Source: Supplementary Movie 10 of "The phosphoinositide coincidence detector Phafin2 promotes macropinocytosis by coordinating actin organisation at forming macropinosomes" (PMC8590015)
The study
The authors use live imaging of human hTERT-RPE1 retinal pigment epithelial cells, with and without Phafin2, to ask what this protein does during macropinocytosis, the uptake of extracellular fluid into large vacuoles (macropinosomes) that arise from membrane ruffles.

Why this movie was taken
It is the wild-type example in a test that follows single macropinosomes over time; knockout cells were filmed separately. The cells stably express MyrPalm-mCherry (red), a plasma membrane marker used to find cup-shaped forming macropinosomes, and mNeonGreen-2xFYVE (green), a probe for the lipid PtdIns3P, used as the sign of endosomal identity. Overlap appears yellow. Macropinocytosis was stimulated with HGF. It is a single two-colour panel, a small crop of a cell, deconvolved, with one image every 5 s and a printed clock from 0 to 180 s. No scale bar is visible in the frames supplied.

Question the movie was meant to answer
What becomes of a macropinosome in a wild-type cell, and does its membrane acquire the PtdIns3P probe, and if so when?

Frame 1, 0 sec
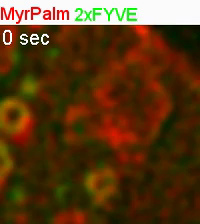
An HGF-stimulated RPE1 cell is turning plasma membrane into endosomes, and this crop already holds both ends of that process. HGF receptor signalling is known to drive actin-based ruffles that fold over and seal as cups, trapping fluid in a macropinosome. The new vacuole must then get through the cortical actin, lose its plasma membrane identity and gain an endosomal one, usually when Rab5 recruits the kinase Vps34 to make PtdIns3P. MyrPalm-mCherry, anchored in the membrane by its lipid tails, marks the ruffles and is carried inward with them; 2xFYVE binds PtdIns3P and reports the switch.

Near what is probably the cell margin, MyrPalm-rich membrane is folded into an irregular, roughly cup-like outline with almost no 2xFYVE along it, as expected of ruffles or a cup still forming, though one optical plane cannot show whether anything has sealed. Farther from this margin, round vacuoles carry both markers around a dark lumen, so these are probably older macropinosomes that have already acquired PtdIns3P, and smaller 2xFYVE spots are probably early endosomes. The test is whether a newly formed, MyrPalm-only vacuole survives, and when it gains the probe.

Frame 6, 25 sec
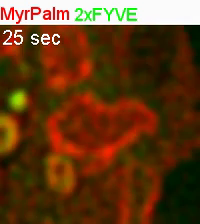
A large cup has resolved into what looks like a nascent macropinosome, still wrapped in plasma membrane and without detectable PtdIns3P. By 5 s MyrPalm traces a nearly continuous outline just inside the cell margin and separate from it, consistent with sealing, although an opening above or below this plane remains possible. The vacuole does not round up: its wall folds inward at 10 s, it flattens, and by 25 s it is bean-shaped with a drawn-out end toward the margin. Such floppiness suggests slack membrane pushed by forces from outside, probably cortical actin and actomyosin, which this movie does not label.

2xFYVE does not line this wall, while the neighbouring smaller macropinosomes keep both markers, so the probe is available and this membrane has simply not matured. Meanwhile the cell pushes a thin, MyrPalm-faint sheet beyond its former edge from about 15 s, so protrusion continues beside the new vacuole.

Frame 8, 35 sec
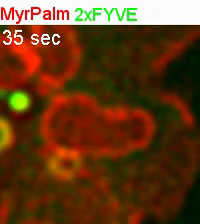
The nascent macropinosome persists but has not matured: between 25 and 35 s its wall stays MyrPalm-rich, with no convincing 2xFYVE signal. Its drawn-out end becomes blunt and its outline smooths into a capsule with a shallow waist. The membrane has probably been freed from some local pulling or squeezing by cortical actin, although the plane of section may also have shifted.

The small, double-labelled macropinosome now sits against this wall and looks rounder. The two lumens stay distinct, and 2xFYVE does not spread onto the large vacuole, so this is contact at most, with no sign of fusion.

HGF-driven uptake seems to be occurring at several sites. Deeper in the cell, patchy MyrPalm resolves at 30 s into another rounded, 2xFYVE-negative profile, and by 35 s a MyrPalm-bright wall lies beside it; these are probably more cups or young macropinosomes. The margin also keeps remodelling, advancing on one side of the vacuole while a gap opens on the other, bordered by a curved, ruffle-like fold.

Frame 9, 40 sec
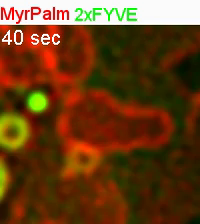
The nascent macropinosome is still intact and immature: MyrPalm encloses its whole visible profile at 40 s, with no 2xFYVE rim. Its wall is still being deformed from outside, because the capsule now tapers from a broad inner end to a narrower outer one, with the shallow waist opened into a sloping shoulder. Slack membrane under uneven cortical force would probably do this. All structures shift together, so this is drift or crop movement and not inward transport.

That shift brings older neighbours into view, including a ring with strong 2xFYVE as well as MyrPalm. PtdIns3P can therefore build up on macropinosomes that still carry plasma membrane marker, so the two identities overlap. The small double-labelled macropinosome still touches the large one without merging, and a short MyrPalm-rich extension now projects from its far side, possibly a recycling tubule or just adjacent membrane.

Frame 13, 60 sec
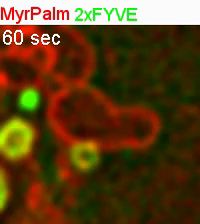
The nascent macropinosome stays intact but immature through 60 s: MyrPalm still lines its wall, with no 2xFYVE rim. Its shoulder sharpens into a notch between a broad inner lobe and a blunt outer one, so the slack wall is still being deformed, though it does not divide. The gap and folds at the nearby margin leave the field by 55 s, probably because the cell sheet has spread past them, leaving the vacuole surrounded by cytoplasm.

Its small neighbour matures instead: between 50 and 60 s that ring shifts from MyrPalm-dominated to 2xFYVE-rich and loses its extension, consistent with PtdIns3P synthesis or membrane sorting.

Deeper in, at 55 s, a thin double-labelled bridge links the compact 2xFYVE endosome to the older ring. By 60 s it is gone, the ring looks larger and peaked toward the endosome, and the endosome has less MyrPalm. Brief fusion or tubular transfer would fit, but a single frame cannot prove continuity.

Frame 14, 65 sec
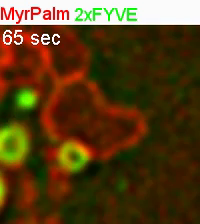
The nascent macropinosome is still being reshaped, and the first trace of PtdIns3P may now be reaching its wall. By 65 s its blunt outer lobe has shortened and become angular, while the wall beside the small macropinosome bulges outward, as if fluid and slack membrane were shifting inside a soft bag under uneven cortical force. A tilt through the focal plane could add to this. MyrPalm still dominates, but a barely detectable 2xFYVE line follows the inner lobe, absent at 60 s and absent from the neighbouring MyrPalm-lined profile. It lies beyond the small neighbour's glow, so that vesicle does not explain it, though one faint frame is weak evidence.

The small macropinosome now sits in a dent in this wall, its 2xFYVE stronger than at 60 s, so its PtdIns3P is probably still rising. MyrPalm is brightest where the two membranes meet, most simply explained by two walls overlapping; the lumens remain separate, so the vesicle is docked or pressed in, not visibly fused.

The older ring has also become more 2xFYVE-dominated, losing relative MyrPalm, consistent with continued removal of plasma membrane components, though a slight focus change could contribute.

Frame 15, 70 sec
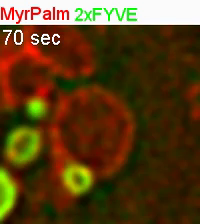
The nascent macropinosome abruptly rounds up: within one 5 s interval its notch and angular outer lobe disappear, leaving an almost circular profile. After more than a minute of being bent and pinched, its shape now seems to be set by its own membrane tension and fluid content. Its outline shortens while the enclosed area grows slightly, as expected when slack, folded membrane smooths out. The likeliest cause is release from surrounding cortical actin, although actin is unlabelled, and fluid entry or a changed section could contribute.

Rounding and the first trace of PtdIns3P come together as far as 5 s sampling can tell. MyrPalm still dominates the wall, but a thin, very faint 2xFYVE arc now follows the side facing away from the older ring, after a similar trace on the inner lobe at 65 s. The movie therefore cannot say that rounding comes first.

The vacuole also separates from the neighbouring MyrPalm-lined profile, leaving a strip of cytoplasm between them. The dent that held the small macropinosome has filled out; that vesicle stays beside the wall, displaced outward with its 2xFYVE and separate lumen intact, so no fusion has yet occurred. The older ring has become oval, but still carries both markers.

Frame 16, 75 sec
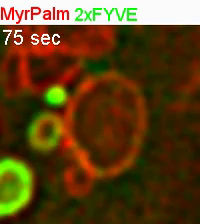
PtdIns3P becomes clearly detectable on the large macropinosome at 75 s: a weak 2xFYVE rim now runs around most of the wall over MyrPalm, building on the barely visible trace of the previous 10 s. Such a broad onset fits Vps34 acting along the membrane, but it needs to persist.

The small 2xFYVE-rich macropinosome has vanished from beside the large one, so fusion is a real possibility. Allowing for the shift of the whole crop, its expected position falls on the large vacuole's wall, where the new rim is about twice as strong as on the opposite side, as if PtdIns3P-bearing membrane had been added. Fusion would then boost maturation but not start it, since the first trace came before the vesicle was lost. The MyrPalm-only ring now nearby is probably adjacent membrane visible at 70 s, not the same vesicle stripped of PtdIns3P in 5 s. No opening between the lumens was caught, and the vesicle may simply have left focus.

The large vacuole's profile also lengthens and enlarges by nearly a fifth, more than so small a vesicle could supply, so a change of shape or section must contribute. The older ring now presses against the wall, its lumen still separate.

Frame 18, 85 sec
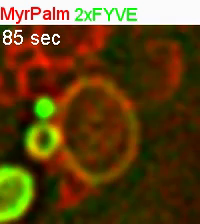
The large macropinosome is now building its endosomal identity. The faint 2xFYVE rim noted at 75 s has persisted, and by 85 s it is about twice as strong and covers much of the wall as a weak overlap with MyrPalm. It is clear on walls facing away from the older ring, so overlap with that neighbour cannot explain it. Such broad onset fits PtdIns3P made along the membrane, probably by Vps34, although lipid delivered by fusion could also have spread. PtdIns3P remains far lower than on the mature rings. The vacuole is now rounded and at its largest profile so far, so the lipid is building up on a membrane no longer visibly squeezed, as expected if it has escaped cortical actin.

The compact endosome draws into a teardrop against the older ring at 80 s, then rounds up by 85 s with only a faint link left. It loses its trace of MyrPalm while the ring brightens in both markers, suggesting another brief exchange, though focus may contribute. The MyrPalm-only ring collapses into a wedge without gaining 2xFYVE, as expected of folded or flattened membrane.

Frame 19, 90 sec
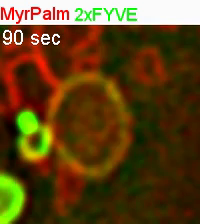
The large macropinosome keeps gaining endosomal identity: at 90 s the 2xFYVE overlap is stronger and forms longer stretches over MyrPalm, especially on the outer end and the wall facing away from the older ring. MyrPalm still dominates other stretches, so PtdIns3P is building up unevenly while plasma membrane marker remains. A third rise in a row makes flicker unlikely and fits continuing synthesis, probably by Vps34. The vacuole stays smooth and about the same size, and no bright endosome is seen merging with it here.

The compact endosome has closed the gap to the older ring, elongated slightly, and now sits where the ring's wall appears interrupted. This is tight docking or the start of fusion, but its body remains distinct and the ring's lumen stays dark, so mixing is not shown.

The MyrPalm-lined compartments beside the vacuole now appear as one tall arch reaching its wall, still without 2xFYVE, so these membranes have not matured alongside it.

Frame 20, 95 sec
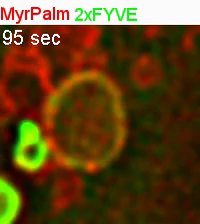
The compact endosome and the older ring now look like one compartment, making fusion the best reading of their repeated contacts. At 95 s a broad, 2xFYVE-rich neck replaces the boundary between them, giving a keyhole shape. Marker mixing supports this: the endosome's near half gains some MyrPalm overlap, while the ring becomes more 2xFYVE-dominated and keeps MyrPalm mainly on its far side. Such fusion between PtdIns3P-positive membranes is typically driven by Rab5 effectors and SNAREs, unlabelled here. The ring's lumen has not extended into the endosome, however, so tight overlap below the resolution limit remains possible.

The large macropinosome keeps accumulating PtdIns3P: 2xFYVE on its wall is about a fifth stronger than at 90 s and overlaps MyrPalm along most of it. The side facing the ring stays relatively MyrPalm-rich, so PtdIns3P is not spreading from that contact. A small MyrPalm-rich spot appears on the wall nearby, perhaps a sorting domain or just touching membrane; one frame cannot tell.

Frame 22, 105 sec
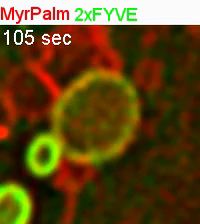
The older ring has now probably absorbed the compact endosome, which resolves the doubt at 95 s in favour of fusion. By 100 s the endosome is only a pointed stub on the ring, and by 105 s a single smooth oval remains, larger than before and with a wider lumen, as expected if the endosome's membrane flowed into its wall. MyrPalm, patchy at 95 s, is now blended with 2xFYVE around the whole rim, so the lipids have probably mixed within seconds. The endosome slipping out of focus would not easily explain that growth.

The large macropinosome continues to mature: 2xFYVE is stronger again and now overlaps MyrPalm almost all round, including the side facing the ring, which had lagged. It stays smooth and intact, but its profile is now about a tenth smaller than at its largest at 85 s, from loss of fluid or membrane or from a slow change of section. Although the ring presses against it, their lumens remain separate. The MyrPalm-rich spot has become a short patch where unconverted membrane lies alongside, so simple contact is likelier than a sorting domain. The adjacent arch still lacks 2xFYVE.

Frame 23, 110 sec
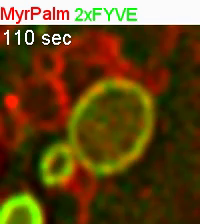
The large macropinosome is still building endosomal identity while keeping its plasma membrane marker. By 110 s 2xFYVE is about a quarter stronger than at 105 s and forms a more continuous rim, with only short MyrPalm-rich stretches left, mainly on the outer end. PtdIns3P is therefore still accumulating all around the wall, probably through continued Vps34 activity and lateral diffusion. The vacuole becomes slightly oval without further shrinkage in this interval, so it is surviving maturation intact.

The older ring touching it abruptly loses 2xFYVE and its rim thins, while the mature macropinosome deeper in stays bright, so bleaching or probe depletion cannot explain this. Membrane could be passing into the large vacuole at their blended contact, but both lumens remain closed, and the large vacuole's gain is no steeper than before. A local tilt or focus shift is at least as likely, and it makes brightness and rim width weaker evidence for the earlier fusion.

The neighbouring arch now looks like a closed, rounded profile beside a smaller MyrPalm ring. Neither carries 2xFYVE, so these may be younger macropinosomes or folds.

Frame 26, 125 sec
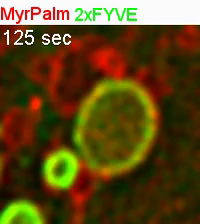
The large macropinosome keeps strengthening its endosomal identity: from 110 to 125 s 2xFYVE on its wall rises by about a fifth, with some flicker, and PtdIns3P and MyrPalm now run together almost all round, with small MyrPalm-rich stretches shifting from place to place. It stays smooth and oval, so conversion has not been followed by rupture or return to the surface. Its profile is, however, roughly a sixth smaller than at 85 s. In macrophages, macropinosomes shrink by exporting ions and water (PMC9203271), which could begin here too, but a slow drift of section is also possible. A MyrPalm strand meets its outer end from 115 s, perhaps a tubule, but more simply neighbouring membrane.

The older ring stays dim until 120 s, then by 125 s regains a thick, intensely 2xFYVE-rich rim. This quick rebound makes the transfer into the large vacuole considered at 110 s unlikely; the ring probably tilted or moved through focus, although fusion with an unseen endosome could also have brightened it. The two lumens stay separate.

The rounded MyrPalm profile loses its inner wall by 120 s, and a taller arch lies farther outward at 125 s. Such rapid rearrangement without 2xFYVE suits ruffle folds better than the young macropinosome suggested earlier.

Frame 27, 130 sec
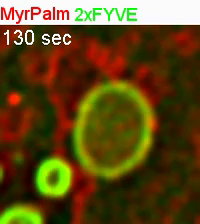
The large macropinosome keeps its endosomal identity and evens it out slightly: at 130 s 2xFYVE runs almost unbroken over MyrPalm, the MyrPalm-rich stretch at the inner end is gone, and one small patch remains on the side facing away from the older ring. Lateral mixing of PtdIns3P and marker would do this, though such patches have come and gone before. The vacuole is a little narrower but intact.

The older ring moves away from the large vacuole, leaving a wider gap filled with MyrPalm-only membrane, so their long contact ends without fusion. Its thick, 2xFYVE-rich rim persists, so the brightness regained at 125 s was more than a one-frame flicker.

The arch now becomes a long strand reaching from its former side to the ring, with a short branch to the large vacuole. Its lack of 2xFYVE again suits a plasma membrane fold, although a tubule is possible. A compact MyrPalm-only spot moves away from the large vacuole, farther than its neighbours shift; if it is the same spot, it could be a transport carrier.

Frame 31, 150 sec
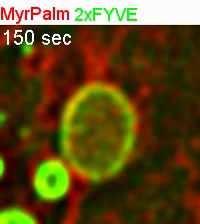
The large macropinosome stays in its PtdIns3P-positive state through 150 s, intact and only slightly narrower. The smoothing of its two markers at 130 s did not last: the MyrPalm-rich patch opposite the older ring fades after 140 s, while other stretches show more MyrPalm on the near side and outer end. Shifting overlap with nearby membrane explains this more simply than a fixed sorting domain. The MyrPalm stalk at the outer end persists, so a tubule remains possible, but attachment is unproven.

The older ring keeps its intense 2xFYVE rim, and the large vacuole closes back toward it, so the separation at 130 s was temporary; the two lumens remain distinct. Between them, the long MyrPalm strand fragments, again suiting a mobile fold.

The compact MyrPalm-only spot reverses toward the large vacuole at 135 s and is gone by 140 s, weakening the idea of outward transport. A faint 2xFYVE spot, probably an early endosome, also approaches by 140 s but stalls without fusing.

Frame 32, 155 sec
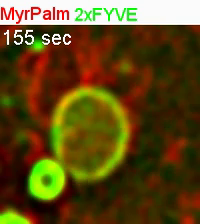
The large macropinosome and the older ring have come into direct contact. The MyrPalm-only membrane that lay between them at 150 s, along with the strand running past the contact, is gone by 155 s, and the large vacuole has moved toward the ring. The intervening fold has probably retracted or left the focal plane. The large vacuole's wall looks flattened and very faint where they meet, which could be the start of fusion. However, the ring keeps its full rim and small, separate lumen, and deconvolution beside so bright a structure can darken a weaker neighbour, so this is only docking for now.

Elsewhere the large vacuole stays mature and intact, with 2xFYVE slightly more prominent on the side away from the ring and MyrPalm still mixed in, especially on the near side of its outer end. The MyrPalm stalk there has narrowed to a bright point near the wall, again suggesting mobile neighbouring membrane, although a tubule remains possible.

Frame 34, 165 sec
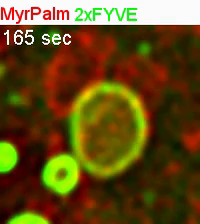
The large macropinosome is holding its endosomal state without fusing with the older ring. Its wall is continuous again beside the ring by 165 s, and the ring keeps its own rim and small lumen. The faint stretch at 155 s was therefore not a lasting fusion opening, and probably reflected focus or deconvolution. The two still touch, so they are docked at most.

2xFYVE remains around the whole wall, with MyrPalm mixed in and no clear shrinkage. At 165 s 2xFYVE sits slightly to one side of MyrPalm on both opposite walls, as expected from a channel offset, so earlier notes may have over-read side-to-side differences as lipid patches.

The MyrPalm stalk at the outer end has gone, while nearby loops rearrange without gaining 2xFYVE; mobile folds explain this better than a stable tubule. The small 2xFYVE spot, probably an early endosome, moves away from the vacuole without fusing. A bright 2xFYVE-rich endosome appears deeper in as the crop shifts, and is not newly formed.

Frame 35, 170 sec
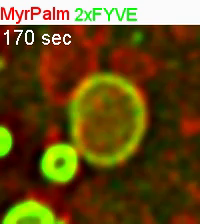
The large macropinosome is still intact and endosomal at 170 s, and little else has changed. 2xFYVE and MyrPalm run together around almost the whole wall at similar size, so PtdIns3P has now stayed on this membrane for well over a minute while plasma membrane marker remains. The slight fall in 2xFYVE is no larger than earlier flicker and does not show lipid turnover.

The older ring stays docked without fusing. It becomes a little rounder, its small lumen remains closed, and the large vacuole's wall is again weak in 2xFYVE where they touch. This faintness also came and went at 155 s, so it probably reflects the very bright neighbour more than an opening.

The crop shift reveals a lumen in another bright 2xFYVE-rich compartment deeper in, so that is a vacuole, probably a mature macropinosome. The MyrPalm loops near the large vacuole's outer end keep rearranging without gaining 2xFYVE, consistent with surface folds.

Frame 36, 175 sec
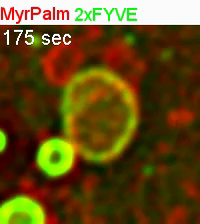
The large macropinosome keeps its endosomal identity at 175 s, with 2xFYVE and MyrPalm still around almost the whole wall and no clear change in size since 170 s. 2xFYVE falls slightly for a second frame while MyrPalm does not, too small a change yet to read as lipid turnover. MyrPalm again sits slightly to one side of 2xFYVE on both opposite walls, which supports a channel offset rather than separate lipid domains.

The older ring stays docked without fusing. The large vacuole's wall is flattened against it and weak in 2xFYVE, but MyrPalm still marks membrane at the contact and the ring's small lumen remains closed, so this looks like two apposed walls and not an opening.

Near the outer end, one MyrPalm-lined profile contracts into a compact loop against the vacuole, still without 2xFYVE, again suiting a mobile surface fold. A streak across the vacuole's interior carries 2xFYVE as well as MyrPalm, so it is probably a curved part of the vacuole's own wall above or below this plane, since the rim is undivided. A small 2xFYVE spot, probably an early endosome, appears nearby without touching it.

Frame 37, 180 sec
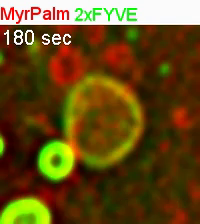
The large macropinosome reaches the end of the movie intact and still endosomal: at 180 s it is slightly rounder, with PtdIns3P and MyrPalm around almost the whole wall. 2xFYVE has nevertheless fallen in each frame since 165 s, by about a third in all, while MyrPalm has not, so lost focus alone does not easily explain it. Bleaching or the start of PtdIns3P turnover is possible, but the neighbouring rings are too bright in this display to tell. The streak across its interior has mostly gone while the rim stays undivided.

The older ring remains docked, its small lumen separate. MyrPalm is stronger at the contact, where the large vacuole's wall still lacks clear 2xFYVE. Two pressed walls and the channel offset probably explain this, and it shows no opening. The MyrPalm loop at the outer end is still without 2xFYVE.

In this wild-type cell, then, the vacuole stayed MyrPalm-only and deformed for about a minute, rounded up at 70 s as the first trace of 2xFYVE appeared, and gained a clear rim from 75 s that strengthened until about 130 s. Its profile shrank by about a quarter after 85 s. Escape from cortical actin together with maturation would fit, but actin was not imaged and one example cannot show cause.

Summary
An HGF-stimulated RPE1 cell turns folded plasma membrane into fluid-filled macropinosomes, which must survive and gain endosomal identity. At 0 s, MyrPalm marks an irregular, cup-like structure near the probable margin, and from 5 s it traces a nearly closed vacuole. Until 60 s this nascent macropinosome has no 2xFYVE rim, while its wall is bent and notched, probably by cortical actin forces. It rounds up at 70 s, as a barely detectable 2xFYVE trace appears at 65–70 s. The rim is clear at 75 s, reaches about half its plateau by 95–100 s and levels off near 130 s, fitting PtdIns3P made by the class III kinase Vps34, the main source on macropinosomes in other work (PMC4179697). The vacuole stays intact and double-labelled to 180 s, although 2xFYVE falls by about a third after 165 s. Its profile is largest near 85 s and about a quarter smaller by the end; this could be real shrinkage, which in macrophages follows ion and water export (PMC9203271), or a slow change of section. Nearby, a small macropinosome matures at 50–60 s and disappears at 75 s, while an older ring apparently absorbs a compact endosome between 95 and 105 s. That ring later docks on the large vacuole without visible fusion.

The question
The followed macropinosome survives to the end of the movie and does acquire the PtdIns3P probe. For this vacuole the answer is clear: no rim through 60 s, a trace at 65–70 s, an unmistakable rim from 75 s that strengthens until about 130 s and is still present at 180 s. Age at onset is less certain, because sealing cannot be timed in one optical plane; if it sealed near 5 s, the delay was about 60–70 s. The movie shows one vacuole and not its fate after 180 s. By comparison, the Phafin2-knockout example from the same study (Supplementary Movie 11) stays MyrPalm-only although small 2xFYVE spots touch it, then collapses between 70 and 80 s on its own clock. That fits a need for Phafin2 before endosomal conversion, but two single vacuoles with unaligned clocks cannot prove it. Some macropinosomes filmed in RPE1 cells with the same probes also fail and fuse back with the plasma membrane (PMC8325962).

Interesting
First, the macropinosome rounds up at 70 s just as PtdIns3P becomes detectable. Escape from cortical actin might permit maturation, maturation might help release it, or both might follow a shared clock. The coincidence is fairly clear, but the order is not resolved at 5 s sampling and the link is a guess. Imaging actin with 2xFYVE faster in many cells, then acutely perturbing actin or Vps34, would test it.

Second, the small 2xFYVE-rich neighbour vanishes at 75 s, and the new rim is about twice as strong where it had been. Fusion might deliver PtdIns3P or maturation machinery, but the first trace came earlier and the rim kept rising for almost a minute, so fusion could add to maturation without starting it. Loss of focus is equally possible, so confidence is low. Fast volumetric imaging with a fluid dye in one vesicle would reveal content mixing.

Third, the older ring probably absorbs an endosome within seconds, and the single oval that remains is about as large and 2xFYVE-rich as the two together. Yet it stays unfused against the large vacuole at 155–180 s, whose 2xFYVE signal is much weaker. Fusion competence may depend on maturation stage. The difference is moderately secure, the cause speculative. Tracking Rab5, tethers and SNAREs during contacts, with longer filming, would test it.

